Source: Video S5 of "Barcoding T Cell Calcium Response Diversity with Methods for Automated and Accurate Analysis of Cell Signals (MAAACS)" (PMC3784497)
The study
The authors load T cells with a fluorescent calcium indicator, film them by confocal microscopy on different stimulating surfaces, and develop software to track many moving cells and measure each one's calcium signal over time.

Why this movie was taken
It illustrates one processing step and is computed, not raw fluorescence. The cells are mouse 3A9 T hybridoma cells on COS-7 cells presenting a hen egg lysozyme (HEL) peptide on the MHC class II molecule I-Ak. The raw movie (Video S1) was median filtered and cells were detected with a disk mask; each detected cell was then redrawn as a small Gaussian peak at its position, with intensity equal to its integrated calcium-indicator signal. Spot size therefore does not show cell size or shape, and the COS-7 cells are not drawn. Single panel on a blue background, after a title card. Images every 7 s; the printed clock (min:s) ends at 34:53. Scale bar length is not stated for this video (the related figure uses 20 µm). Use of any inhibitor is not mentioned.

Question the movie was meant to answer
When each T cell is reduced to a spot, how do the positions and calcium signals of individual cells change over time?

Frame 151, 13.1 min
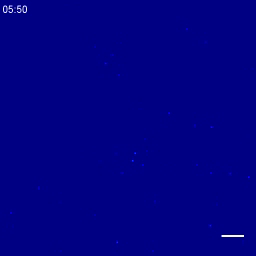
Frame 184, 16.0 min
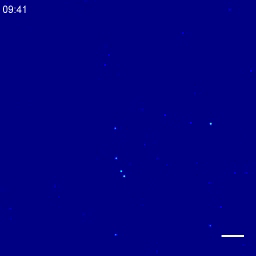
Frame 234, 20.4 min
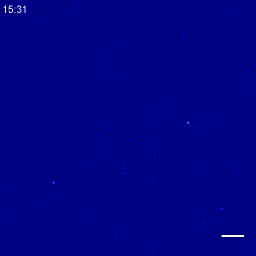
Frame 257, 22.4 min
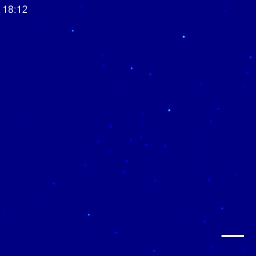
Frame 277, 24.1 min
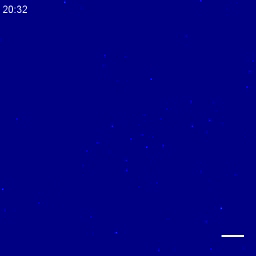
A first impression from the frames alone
A T cell stops moving minutes before its recorded calcium flare. Seen: between about 05:36 and 10:51 this dim cell shifts by roughly a third to a half of the scale-bar length. It then hardly moves from about 12:15 to 17:51, and only afterwards flares to full strength within 14 s (18:05). Other cells, such as the lower-right one, also move early and then park. Their shifts point in different directions, so stage drift explains this poorly. Established: raised calcium is usually regarded as the stop signal for crawling T cells. Inference: in this cell, adhesion or physical settling seems to come before the strong signal, with triggering only later. A small earlier calcium rise, or a brief flare between sampled frames, could still have caused the stop.

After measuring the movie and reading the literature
One T cell settles minutes before calcium flare
One T cell landed, shifted about 9 micrometres, stayed nearly still for about six minutes and then had a calcium burst of about 45 seconds; only 3 of 33 tracked flares showed this order, so it is not evidence that stopping generally comes first.

The decisive tests, peptide-free COS-7 cells and LFA-1 blockade, are not in the available movies, and COS-7 cells are not drawn. Adhesion as the cause of this stop is therefore untested.

What the reader saw is there, in one cell. In the raw and filtered versions of the recording a round T cell appears between two images, at 5:01, as a cell sinking onto the monolayer would. Between 05:36 and 10:51 it shifts about 9 µm, far more than field drift. Net speed fades from about 4 px/min to 0.2-0.6. From 12:15 to 17:51 it ends within 0.35 µm of where it began. Brightness then jumps from 78 to 216 by 18:05, saturates, and is near baseline by 19:01.

No strong flare was missed after arrival. There is a slow rise of about a quarter at 10:24-11:30, in the window the reader named as refuting. The cell had already lost more than half its speed, and nearly the same level (95 against 102) occurred while it moved, so I doubt it was the cause but cannot exclude a contribution.

The raw movie adds that the still body was active. Thin protrusions reached out from about 17:20, first up and right, then downward, and the downward lobe swelled as calcium rose. A protrusive phase near 8:17 brought no flare, and across 21 tracks protrusions were no commoner before flares. That one touched antigen is only an inference.

The order is not shown to be general. Of 33 flaring tracks, 3 moved, parked and then flared, and 24 were not parked just beforehand; no speed difference was detected from arrival, from after the flare, or from age-matched non-flaring tracks. Against my reading, 16 of 20 longer tracks had a slower window before the flare than on arrival, a comparison biased toward slowing, and track fragments weaken any null. The lower-right cell offered as support, identified by position as track 9, rises first near 3:00, at the end of its main movement.

The simplest account is that this cell settled and was triggered separately, minutes later.

The paper says hybridomas slow after calcium rises, with only a loose velocity-calcium link; its Figure S6, seen by legend only, plots both. Minutes of contact before calcium are in print (PMC4549951), as are probing before a rise and protrusion contacts raising calcium. Lymph-node T cells show calcium first. What is left is one ordinary further example.

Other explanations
(1) The small rise at 10:24-11:30 was a weak calcium stop signal. For: it peaks (102) during the last slowing and is the highest value before the flare. Against: speed had fallen from about 4 to 1.7 px/min before it; mean reached 95 at 6-7 min while the cell moved; a single-wavelength dye also varies with focus and shape. Likelihood 0.2.
(2) Adhesion-dependent arrest as an ordered step before triggering (the reader's inference). For: the order in this cell, and 16 of 20 tracks slower than on arrival (biased measure). Against: 24 of 33 not parked before the flare and no difference from controls. The reader's lower-right example, if it is track 9 (identified by position only; its flare is too early to be among the 33), rises first near 3:00, at the end of its main displacement, then flares repeatedly once parked. Likelihood about 0.12 as a general rule here; untested in this cell.
(3) Drift, tracking or drawing artefact. Against: about 1 px of drift against 10 px of shift; isolated cell, same in raw, filtered and trajectory movies. Likelihood below 0.03.
(4) A flare missed between frames. The 7 s sampling and the multi-frame flares in the montage make this unlikely, 0.03; a flare before 5:01, out of view, cannot be excluded.
(5) Protrusions announce flares. For: in the target, protrusions in 57% of frames just before the flare against 8% earlier. Against: also at 7:49-8:38 with no flare; across 21 tracks 0.39 before against 0.44 otherwise, p=0.97. The measure is crude where cells crowd.

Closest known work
Nearest, PMC4549951 (passages opened): a CD4 T cell changed shape in contact with a dendritic cell from 320 to 600 s before its calcium signal. Same: minutes of contact before calcium. Differs: visible contact, primary OT-II cells, elongated rather than round. What is left as new: only one more example, a hybridoma on COS-7 cells with contact unseen.
PMC7910839 (passages opened): microvillus probing for tens of seconds before a sudden calcium rise; weaker stimuli delay it; it also cites calcium preceding adhesion. Differs: controlled delivery, shorter delay.
PMC8222282 (passages opened): brief microvillus contacts with antigen-pulsed B cells raise calcium before a stable synapse. Differs: contacts resolved.
PMC5747518 (passages opened): in mouse lymph-node T cells, calcium peaks on average precede the velocity minimum; the opposite order.
PMC6682365 (abstract only): TCR-dependent arrests on dendritic cells without ICAM-1.
PMC13187322 (abstract only): protrusions start CAR signalling.

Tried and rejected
Peak detection failed at first because I summed the wrong image axis; discarded. Drift rejected. Missed strong flare rejected by the 7 s trace; a small rise remains. Population slowing before the first flare: in 20 tracks with at least 6 min before it, 16 of 20 had a slower pre-flare window and 35% were below 1 px/min (whose script then stopped on a statistics error); in 33 tracks with at least 4 min, no paired difference and 9 of 33 below 1 px/min. The measure does detect the target's own slowing (3.8 to 0.7 px/min). Limits: decoded colour, saturation, crowding, fragmented or swapped tracks. Protrusion as a general precursor: not found in 21 tracks. Peptide-free control and LFA-1 blockade: unavailable.

